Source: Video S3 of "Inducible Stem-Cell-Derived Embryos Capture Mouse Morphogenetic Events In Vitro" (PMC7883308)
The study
The authors build mouse embryo-like structures (iETX embryos) by mixing wild-type embryonic stem cells, trophoblast stem cells and embryonic stem cells in which doxycycline briefly switches on Gata4, which drives an extra-embryonic endoderm fate. They ask how far these structures reproduce events of the early post-implantation embryo.

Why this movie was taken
To follow individual cells live. The Gata4-inducible cells carry a Cerl-GFP reporter (GFP under the Cerl promoter, a marker of the anterior visceral endoderm). Grey is presumably the GFP signal; other cells are not shown separately. Coloured dots and lines are manual tracks, one colour per cell, made after aligning images to correct for drift. Single panel, confocal, z-step 2 µm, one image every 20 min; the printed clock runs from 00h:00m to 06h:40m. Live imaging of this reporter began on day 3 of culture; the age at time zero of this clip is not stated. Scale bar length and orientation are not given.

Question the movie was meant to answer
What do individual Cerl-GFP cells do over time, and does their position in the structure change?

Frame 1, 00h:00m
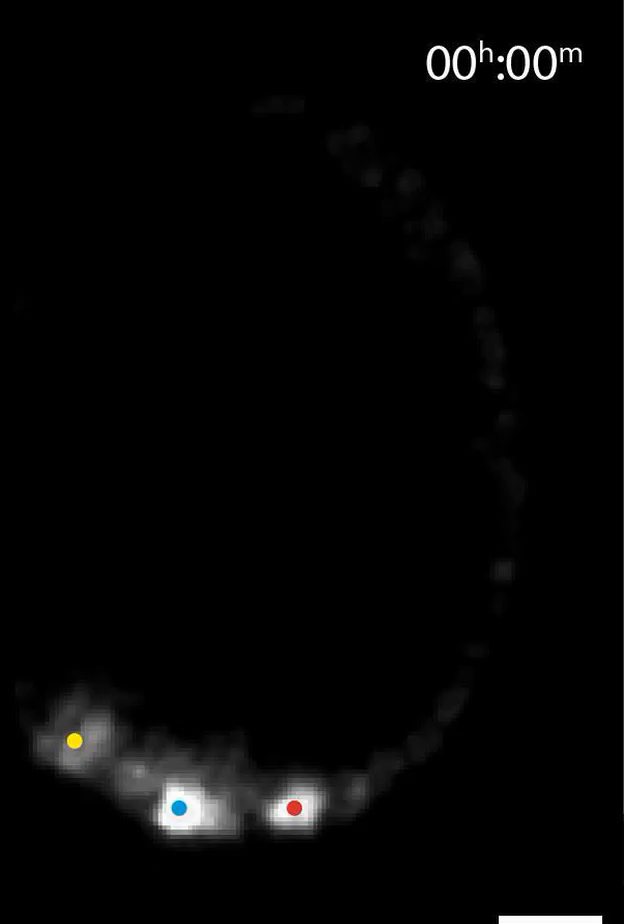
The structure being filmed is a self-assembled mimic of the early post-implantation mouse embryo. Its Gata4-induced cells should form an outer layer like visceral endoderm, wrapped around an epiblast-like compartment from embryonic stem cells and an extra-embryonic ectoderm-like compartment from trophoblast stem cells, both unlabelled here. In real embryos, Nodal from the epiblast induces anterior visceral endoderm (AVE) at the distal tip, while signals from the extra-embryonic ectoderm restrain it elsewhere. Those cells then migrate up one side within hours, as a collective, and secrete Cerl, Lefty1 and Dkk1. By blocking Nodal and Wnt there, they confine the primitive streak to the opposite side. The tracks will test whether Cerl-GFP cells here also move.

At time zero, the Cerl promoter is already unevenly active. GFP is concentrated in a cluster at one end, probably the distal tip, while a thin rim along one flank gives only faint signal, from weak expression or autofluorescence. Two tracked cells at the tip are brightest; the third, dimmer, lies slightly up the other flank, among other weakly expressing cells. The cluster therefore already leans to one side, but a single frame cannot show whether cells moved there or switched on the reporter in place.

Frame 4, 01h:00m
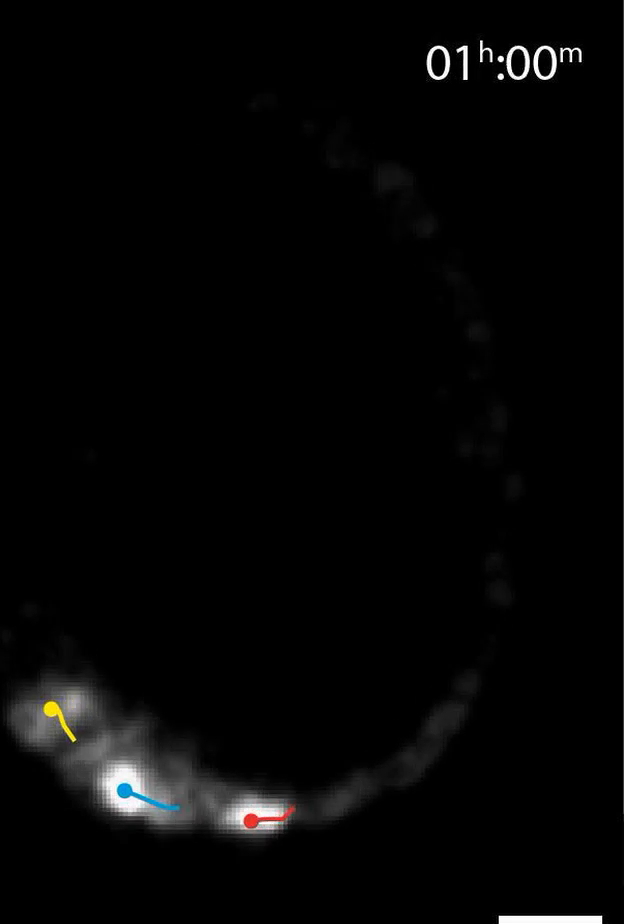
The Cerl-GFP cells are shifting together along the outer layer, from the presumed tip up the flank where the cluster already leaned, as expected if an AVE-like group is migrating. All three tracked cells move the same way round the curve, and the weakly expressing cells between the leading and middle ones shift with them, so neighbours probably stay attached and travel as a sheet. In embryos, AVE cells crawl this way using Rac1-dependent protrusions while keeping their junctions (PMC2914637), but protrusions cannot be resolved here.

The movement is uneven. The middle cell travels farthest, mostly between 20 and 40 minutes, closing on the leader while the trailing cell falls somewhat behind. The trailing cell's GFP also stretches along the layer, suggesting that it is elongating or being pulled. Unequal steps argue against rigid rotation, and a brightfield companion of what matches as the same structure agrees: once aligned, its outline keeps its orientation to within about 3°, while the cells advance 6–9° around it. The layer as a whole could still be sliding over the core, because faint cells follow behind without an obvious gap.

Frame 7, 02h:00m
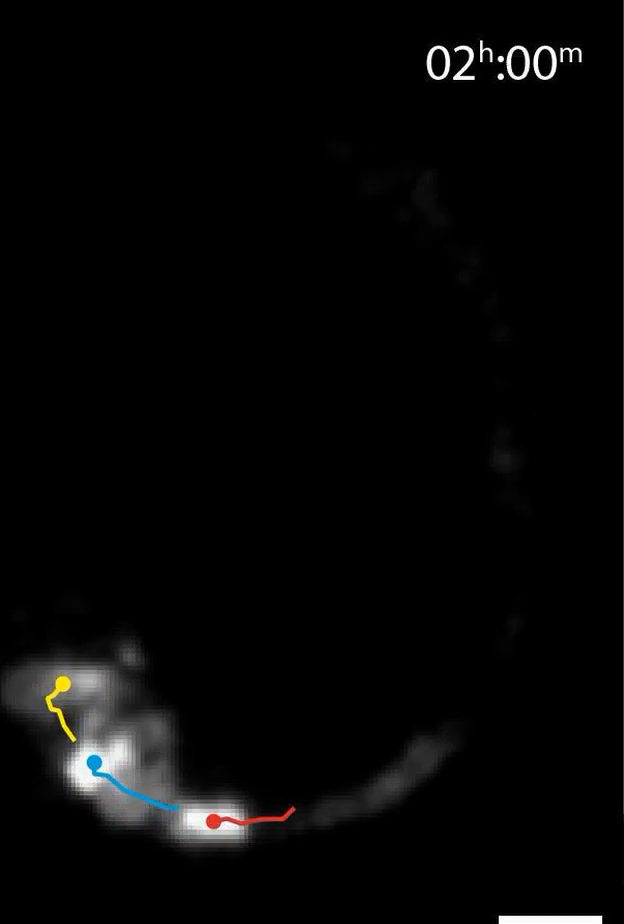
The Cerl-GFP cells keep advancing up the flank, but the group is now compacting at its front. The leader advances least and bends inward from 1h20, most during the last 20 minutes. The middle cell covers about half its hourly path by 1h20, then slows as it nears the leader. The trailing cell drops back further by 1h20, then recovers and ends no farther behind than it began. GFP-positive tissue around the leading and middle cells also thickens toward the core, so cells may be crowding or becoming taller where forward movement meets resistance. In embryos, AVE cells stop at the epiblast–extra-embryonic ectoderm border (PMC3042994). Brightfield of the same structure shows an indentation on this flank, probably that border, but the leader is still roughly 50 µm short of it, so the border is an unlikely cause of crowding.

The faint cells behind the tip also shift the same way around the curve, by about as much as the trailing cell. The aligned outline turns only about 2° while the trailing and middle cells advance 6–7°, so this points to a layer-wide flow more than to rotation, and the shrinking spacing at the front still requires local rearrangement or deformation. The distant rim's fading may simply be cells leaving focus.

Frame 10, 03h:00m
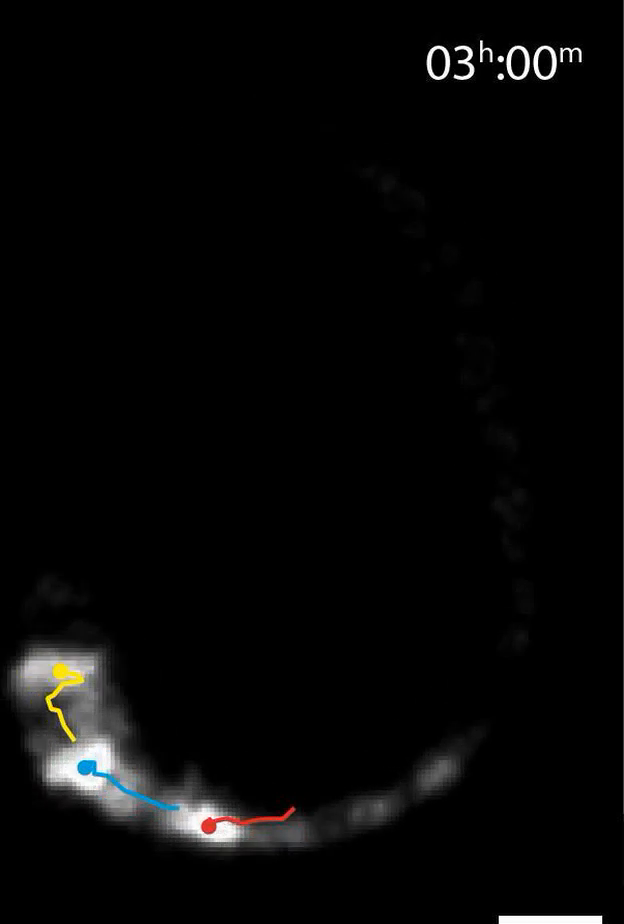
The Cerl-GFP group has nearly stalled, and its cells now rearrange more than they travel. The middle and trailing cells, which led the earlier migration, barely move, and their spacing holds. The leader moves inward toward the core until 2h20, then drifts back outward with a little net advance, so its distance from the middle cell grows again. The compaction I described at the front has therefore partly reversed. The inward bulge of GFP-positive tissue also shrinks into a smoother band along the flank, as if crowded cells were settling back into the layer, although some may have left focus.

The faint cells behind hold their position too, so the pause is shared by bright and weak cells, as in a connected sheet. It falls well before the probable compartment border: in brightfield of the same structure the leader is still about 45 µm from the indentation on this flank. The cause of the pause cannot be read here. GFP now fills the gap behind the trailing cell, from cells closing up, rising reporter or a focus change. The distant rim is again visible as a faint beaded line, which supports focus rather than loss of cells.

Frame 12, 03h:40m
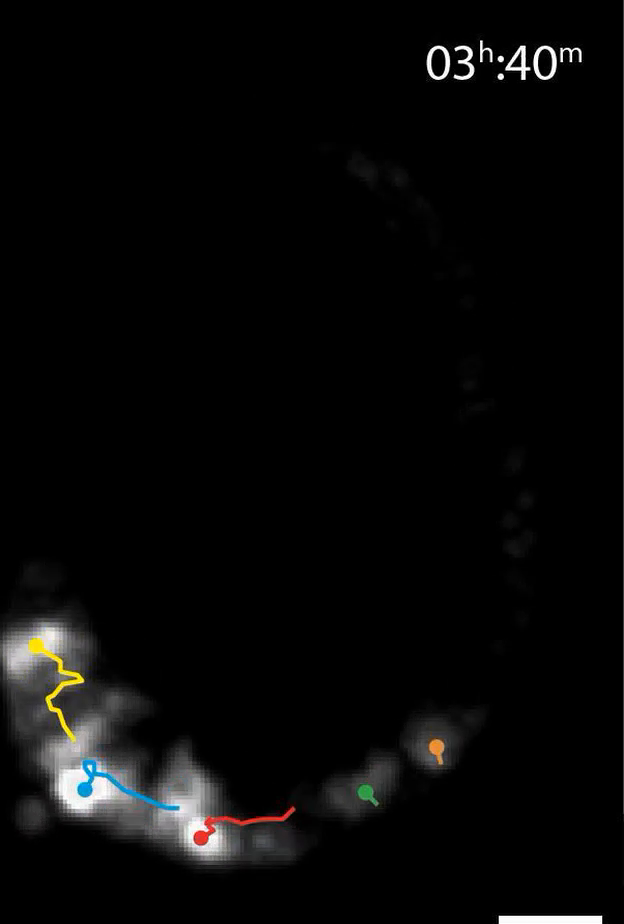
The Cerl-GFP group is stretching apart at its front instead of migrating together. The leader resumes its advance up the flank and outward, mostly after 3h20, while the middle cell slips a few micrometres back toward the tip and outward, so the distance between them grows by about half. The trailing cell mainly shifts outward, staying near the middle cell. Brightfield of the same structure shows the outline at the tip moving outward by about 6 µm over the same 40 minutes, so the outward part of these shifts probably reflects the structure expanding. The leader's advance and the middle cell's slip differ in direction, so rigid rotation cannot explain this step; the leader may be pulling ahead as its neighbours intercalate or stretch.

Two weakly expressing cells behind the tip are now tracked from 3h20. Both move mainly inward with little progress around the curve, and the GFP band between them and the tip cells thins, so they are not clearly following, although a focus change could contribute. Total Cerl-GFP rises by about a fifth, from stronger expression or more cells in focus. GFP-positive tissue again extends toward the core near the bright cells, so the settling I suggested at 3h was at most temporary.

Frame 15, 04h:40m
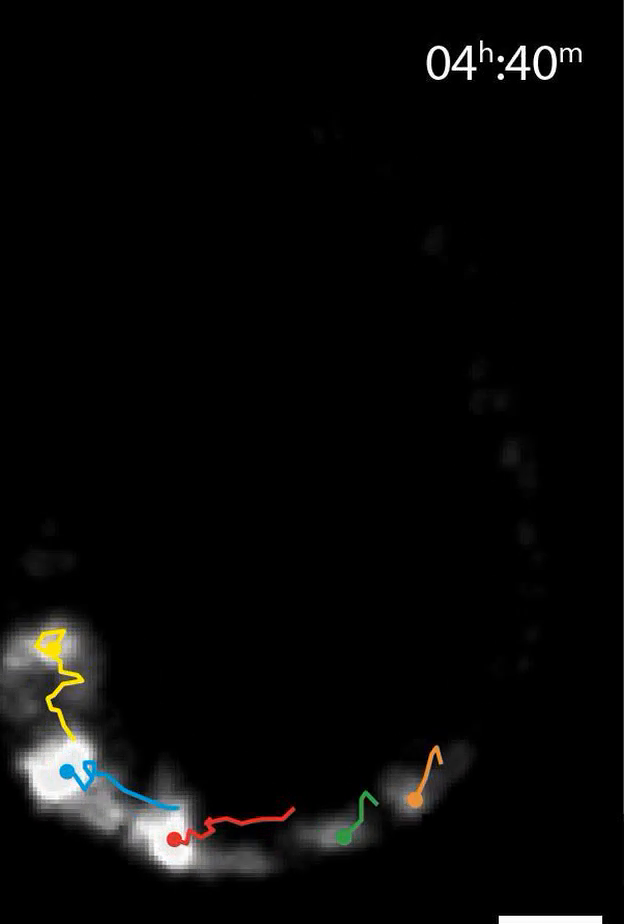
The Cerl-GFP cells behind the leader resume collective movement and close on it as it stalls. The middle cell reverses its backward slip and advances up the flank mostly by 4h00, while the trailing cell advances in two steps, before 4h00 and after 4h20. The leader moves slightly ahead, swings inward, then largely returns, gaining almost nothing along the flank, so its distance from the middle cell shrinks by about a fifth. This undoes roughly half of the 3h40 stretch; the front cells stay farther apart than at 3h.

The two weakly expressing cells move farthest, mainly after 4h00, outward and toward the tip. They are following after all, so their inward shift at 3h20–3h40 was only a brief detour. Spacing behind the middle cell is nearly unchanged, suggesting a connected sheet or layer-wide flow, with deformation concentrated at the front.

GFP brightens and broadens around the middle and trailing cells while the inward extensions shrink. Cells may be gathering into the layer, though rising reporter or a focus change could contribute.

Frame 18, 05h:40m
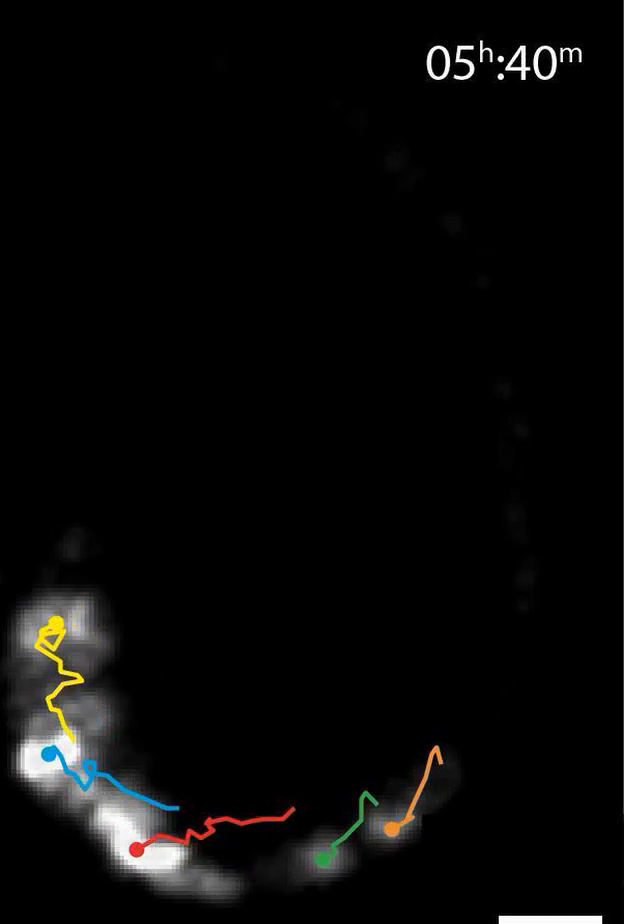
The Cerl-GFP cells are again moving as one connected group up the flank, and all five tracked cells advance by broadly similar amounts. The leader has resumed steady, slow progress, then turns slightly inward after 5h20. The middle cell advances until 5h20, then slips back a little. The trailing cell keeps going but slows, while the two weakly expressing cells pause at 5h00–5h20 and step forward again. Neighbour spacing changes by only about a tenth or less, so the front deformation of the last hour is not continuing.

Such coherence fits a migrating sheet or the whole layer turning. The distant rim could tell these apart, but its faint signal flickers too much to follow.

GFP around the trailing cell lengthens toward the middle cell, so cells there may be stretching along the layer, while the band behind it thins. The leader's GFP is more diffuse and extends inward, which could reflect deformation, overlapping cells or a focus change rather than altered expression.

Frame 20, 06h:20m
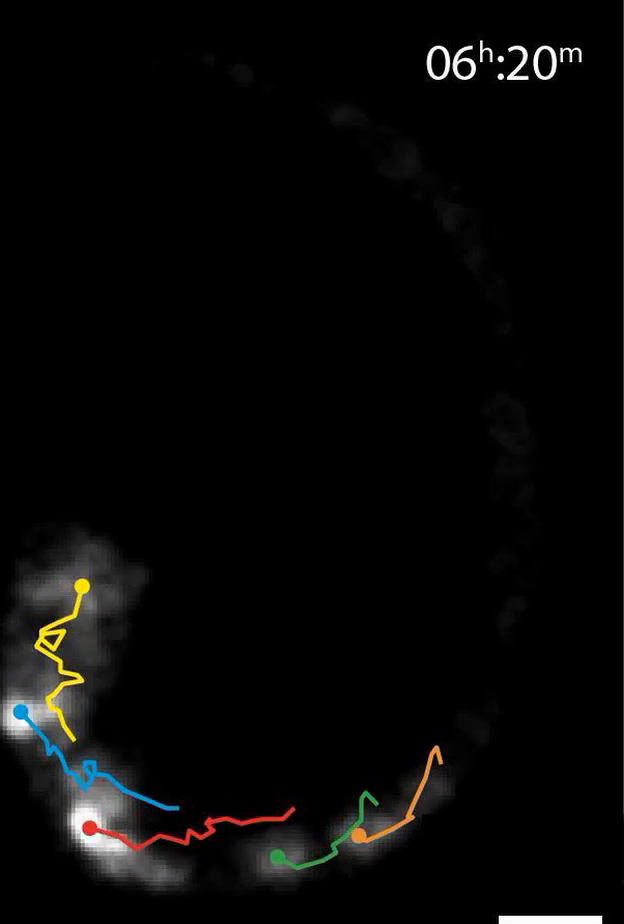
The Cerl-GFP cells are making another collective advance up the flank, but the front of the layer is changing shape as they go. The leader moves faster than in the previous hour and mostly inward until 6h00, then chiefly up the flank. The middle cell makes most of its step after 6h00, outward as well as forward, so its earlier backward slip did not persist. The trailing cell advances steadily, while the rearmost weakly expressing cell slows after 6h00.

Neighbour spacing still changes by only about a tenth, and the tracked cells have kept their order throughout, as expected of a connected sheet. In brightfield of the same structure the flank indents about 25 µm ahead of the leader, probably at the compartment border, so the leader's inward path may partly follow the layer into that indentation. Local bending or crowding could add to it.

GFP around the leader spreads inward and the total signal falls by about a fifth while the distant rim reappears, so a focus change probably contributes. A short, nearly dark stretch still separates the rearmost weak cells from that rim, so whether the opposite flank moves with them cannot be told.

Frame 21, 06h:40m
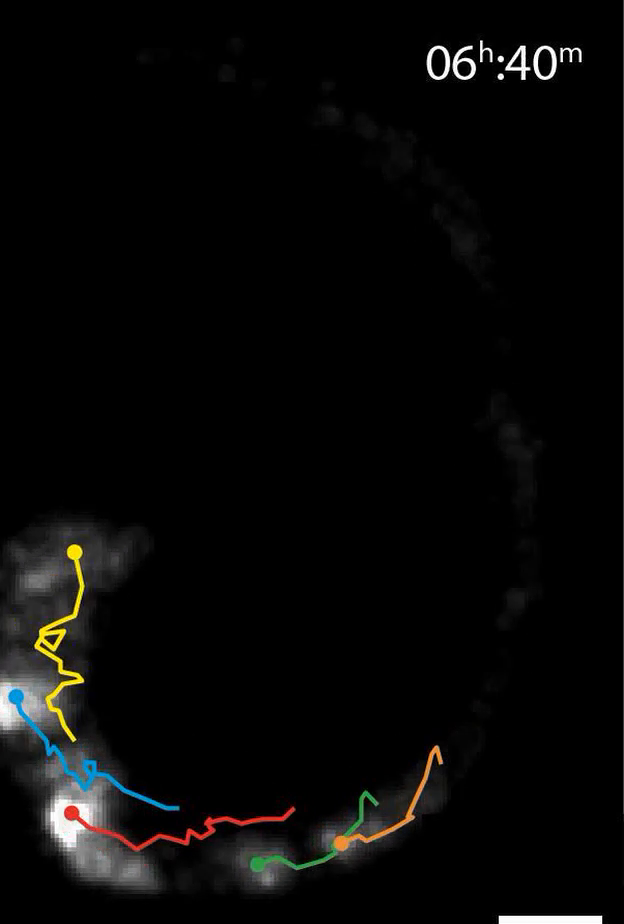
The Cerl-GFP cells end the clip still advancing up the flank, and the leader now pulls ahead. It makes the largest step of the five, slightly outward rather than inward. The middle cell moves least, so the gap between them widens by about a tenth, while the trailing cell closes slightly on the middle one. The weakly expressing cells keep following at nearly constant spacing. The front stretches while the rear holds together, as expected of connected cells moving unevenly.

Over the whole clip, the three original cells keep their order and move 54–64 µm away from where they began near the tip, with the leader-to-middle distance up by about a quarter. The 3h pause was therefore not a final stop. Brightfield of the same structure shows that these cells travel over the body: the aligned outline turns only about 4° in total, while each cell advances more than 30° around it. The leader ends roughly 10–15 µm short of the flank's indentation, probably the compartment border. The pattern fits AVE-like collective migration with local deformation. Weakly expressing cells travel too, so layer-wide flow remains possible.

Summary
In mouse embryos, Nodal from the epiblast induces anterior visceral endoderm at the distal tip. These cells then migrate collectively up one side and secrete Cerl, Lefty1 and Dkk1, confining the primitive streak to the opposite side (PMC4216468). In this iETX structure, Cerl-GFP cells begin as an uneven cluster near the tip, already leaning up one flank (00h00). By 02h00 all three tracked cells have moved that way, and the middle cell has closed about a third of its gap to the leader. The group nearly stalls by 03h00. At 03h40 the front stretches as the leader advances and the middle cell slips back. Advance resumes by 04h40 and becomes coherent by 05h40, with two weakly expressing cells following. By 06h40 all five are still advancing, with their order kept, and the leader is pulling ahead. Total Cerl-GFP rises by about half by 03h40, then levels off, through stronger expression or more cells in focus. The cells behave like a connected, deformable sheet, although junctions and protrusions are not visible.

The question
Largely answered for this structure. Cerl-GFP cells do change position: from 00h00 to 06h40 each original tracked cell moves 54–64 µm around the outer layer, away from the tip, at about 0.20–0.24 µm/min along its path. They move together but in fits and starts, with a pause near 03h00 and opposite movements at 03h40. Rotation of the structure does not explain this. A brightfield companion of what matches as the same structure shows the body turning by about 40° in the raw recording, but after alignment its outline turns only about 4°, against more than 30° for each cell. The cells approach an indentation on that flank, probably the border between the two inner compartments; the leader ends roughly 10–15 µm short of it. Neither compartment is labelled, so the border is inferred. How much is active migration rather than layer-wide flow is not established, and this is one structure and five cells.

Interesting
1. From 03h40 to 06h40, the weakly expressing cells travel about as far as the bright ones. Low-Cerl endoderm may be carried along, or the whole layer may flow. In embryos, unlabelled endoderm ahead of the AVE exchanges neighbours while endoderm over the extra-embryonic ectoderm stays nearly static (PMC3042994). The similar distances are fairly clear; the cause is not. Label all endoderm nuclei and the epiblast, then photoconvert patches on both flanks.

2. Spacing fluctuates mainly at the front, while the middle-to-trailing distance changes little after 02h00. The 03h00 pause comes about 45 µm before the indentation, so it is unlikely to be arrest at the border. The leader may meet local resistance or exchange neighbours. I am moderately confident, since movement in depth could mimic this. Use a membrane reporter for 3D tracking, with laser ablation ahead of the leader or Rac1 inhibition.

3. The structure grows during migration: in brightfield its length rises by about a fifth, from roughly 210 to 250 µm, and the tip moves outward by about 20 µm, mostly after 02h00. This adds outward displacement to the tracks but not the travel around the curve. Confidence is moderate, because the end opposite the tip is ragged early on. Measure whole-structure volume with a ubiquitous membrane label.

